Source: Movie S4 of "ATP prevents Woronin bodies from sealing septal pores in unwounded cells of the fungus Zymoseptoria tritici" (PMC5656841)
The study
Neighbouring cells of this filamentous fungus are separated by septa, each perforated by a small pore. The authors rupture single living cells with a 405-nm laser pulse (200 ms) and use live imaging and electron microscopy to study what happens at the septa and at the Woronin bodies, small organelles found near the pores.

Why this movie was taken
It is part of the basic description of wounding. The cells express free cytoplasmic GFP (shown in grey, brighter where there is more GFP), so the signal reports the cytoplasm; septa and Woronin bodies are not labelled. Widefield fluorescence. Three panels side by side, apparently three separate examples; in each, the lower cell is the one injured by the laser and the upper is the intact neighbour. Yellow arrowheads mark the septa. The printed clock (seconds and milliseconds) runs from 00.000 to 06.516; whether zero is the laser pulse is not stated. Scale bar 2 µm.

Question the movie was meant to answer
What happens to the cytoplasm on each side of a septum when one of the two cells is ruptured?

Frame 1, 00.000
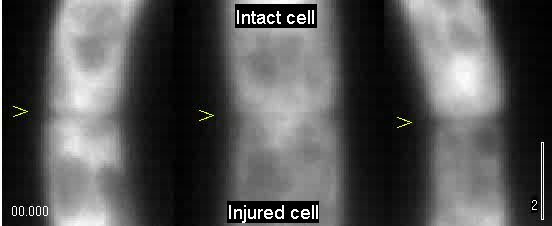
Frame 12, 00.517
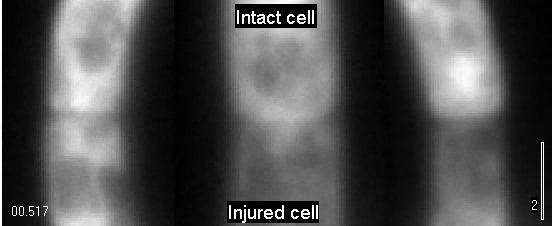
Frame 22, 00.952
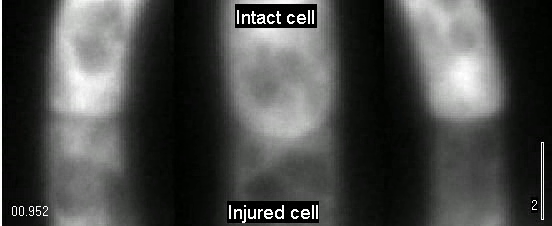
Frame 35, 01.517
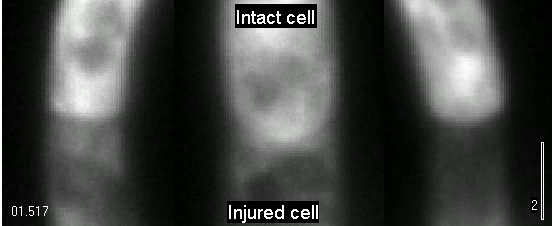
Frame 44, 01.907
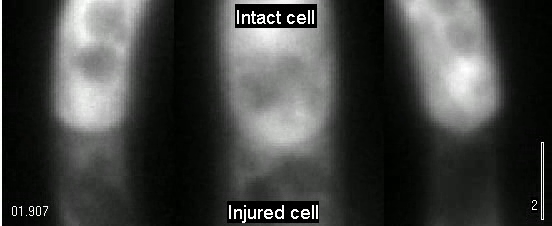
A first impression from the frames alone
In the middle pair septum bending comes about a second before the injured cell collapses, and collapse is stepwise. Seen: the middle septum bows by about 0.95 s, but the injured cell keeps most of its width until two narrowings (about 1.8-2.0 s and near 2.3 s). The sharp oblique edge of its GFP-poor bodies survives until the second step (still visible in frame 52, gone in frame 56). Inference: pressure may fall in stages, first enough to bend the septum, then completely when a second compartment such as a vacuole fails or the wound reopens. A vacuole could temporarily prop up a leaking cell. This order differs from the left and right pairs, where fading comes first and bending late.

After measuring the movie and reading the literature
One wounded cell bends its septum before shrinking
In one of three laser-wounded fungal cells in this movie, the boundary at the cross-wall bulges towards the leaking cell about a second before that cell shrinks in a small and then a larger step, but this was not found in the other cells measured and nothing shows that a vacuole held the cell up.

What cannot be tested comes first: Movie S4 has no membrane or vacuole marker, no pressure reading and no laser mark, so the reader's cause, staged pressure loss with a vacuole as prop, remains open. What can be tested is the order of events, and it is seen in 1 of 3 cells.

In the middle pair the GFP boundary at the septum becomes a convex bowl between frames 8 and 28. Its centre has travelled about three quarters of its final distance by 1.56 s. The walls of the injured cell, found by inflection, stay 105-111 pixels apart until frame 41. Injected haze shows that this measure would not have hidden a collapse of the later size, though it could hide a loss of 5-8%. That the bowl is the septum itself is inferred.

Narrowing then comes in two unequal parts. The first, 107 to about 101 pixels at frames 41-44, starts before the panel dims, so I no longer dismiss it as a brightness effect. But only one wall moves, and it coincides with movement and dimming in all three panels. The second, at frames 52-53, is firm: both walls move in by about a tenth within 43 ms while the intact cell stays in register.

The contrast with the other pairs is softer than stated. Their septa also shift early, by about 30% of their travel, and the middle cell fades as it bends.

Other movies speak against a general rule. In S3, two of three cells bend and narrow within the same 150-ms frame and the third is ambiguous; in S6 only 11 of about 70 pixels of septum movement precede collapse. S7 widths show no separate second step, but bending there was not measured. S8 cells fade with little narrowing.

Those movies do suggest a setting. Laser haze can last over a second, and cells may collapse well after it starts. S4 may begin during such an exposure, which would mix leakage, bleaching and haze decay. This is inference; Methods state 200 ms.

The edge of the GFP-poor body weakens with the second narrowing, but squeezing alone could do that.

The paper, whose three figures and supplement I opened, reads bending and collapse as one sign of a pressure difference. The review PMC5745230 says the same. What is left as new is timing in one cell. Membrane and vacuole markers with a recorded laser trigger would settle it.

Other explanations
1) Vacuole props up the cell, then fails (first reader), about 0.12. For: the GFP-poor body loses edge contrast with the second narrowing. Against: no vacuole marker; squeezing could displace or blur the body; signal over it rises only from 53 to 59; order cannot be resolved within one 43-ms frame.
2) Wound reopens or wall yields locally at 2.3 s, about 0.25 (overlaps the best account). For: one-frame, two-sided narrowing in the middle cell only. Against: wound lies outside the view; 1 of 3 cells.
3) Whole two-step course is an imaging artefact, about 0.08. For: the first step overlaps movement and dimming in three panels; blocky keyframe-like frame at f51. Against: first step starts before the middle panel dims, by a measure little affected by haze; second step is at f53 and spares the intact cell.
4) Early bowl is GFP redistribution and not the septum, about 0.15. For: bright wedge across the septum at frame 1; no membrane marker. Against: smooth convex edge, stable after f22.
5) Early narrowing of about 5-8% hidden by haze, so lead is smaller than it looks, about 0.25. For: injected haze inflates width. Against: inflection width is 105-111 px throughout f1-41.

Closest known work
Nearest: PMC5656841, the source (opened): the same bending and collapse, treated as one event. Left as new: only that in one cell the bulge leads narrowing by about 1 s and narrowing has two parts.
PMC5745230, review by the same group (opened): leakage creates a pressure gradient indicated by septum bending; the passages found give no stages.
PMC10023807, Aspergillus oryzae pore plugging (opened in part): hypotonic bursting and wound-induced turgor pressure on the plug; passages found do not measure septum curvature or collapse order.
Not opened, abstract openings only: PMC5519613 and PMC5345055, compartment dissection and Woronin-body tethering; PMC4844282, turgor loss and vacuole-driven protoplast detachment in plant cells.

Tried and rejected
My earlier reading that the first narrowing is mainly a brightness artefact was weakened by the inflection measure. Lateral or focus jump as cause of the second narrowing: rejected by registration and two-sided wall movement. Repeated frames: no zero frame difference. Keyframe at f51: narrowing comes two frames later. Half-maximum width in S3 #3 frame 25 (83 px) suggested bending before narrowing, but inflection gives 58 px, so haze had inflated it. S8 #1: the GFP edge moves before most narrowing, but its flanks move too, so shift and bending cannot be separated; S8 #4 edges were unstable. Automatic septum sagitta in the middle panel failed at f31-41. Vacuole failure could not be tested.

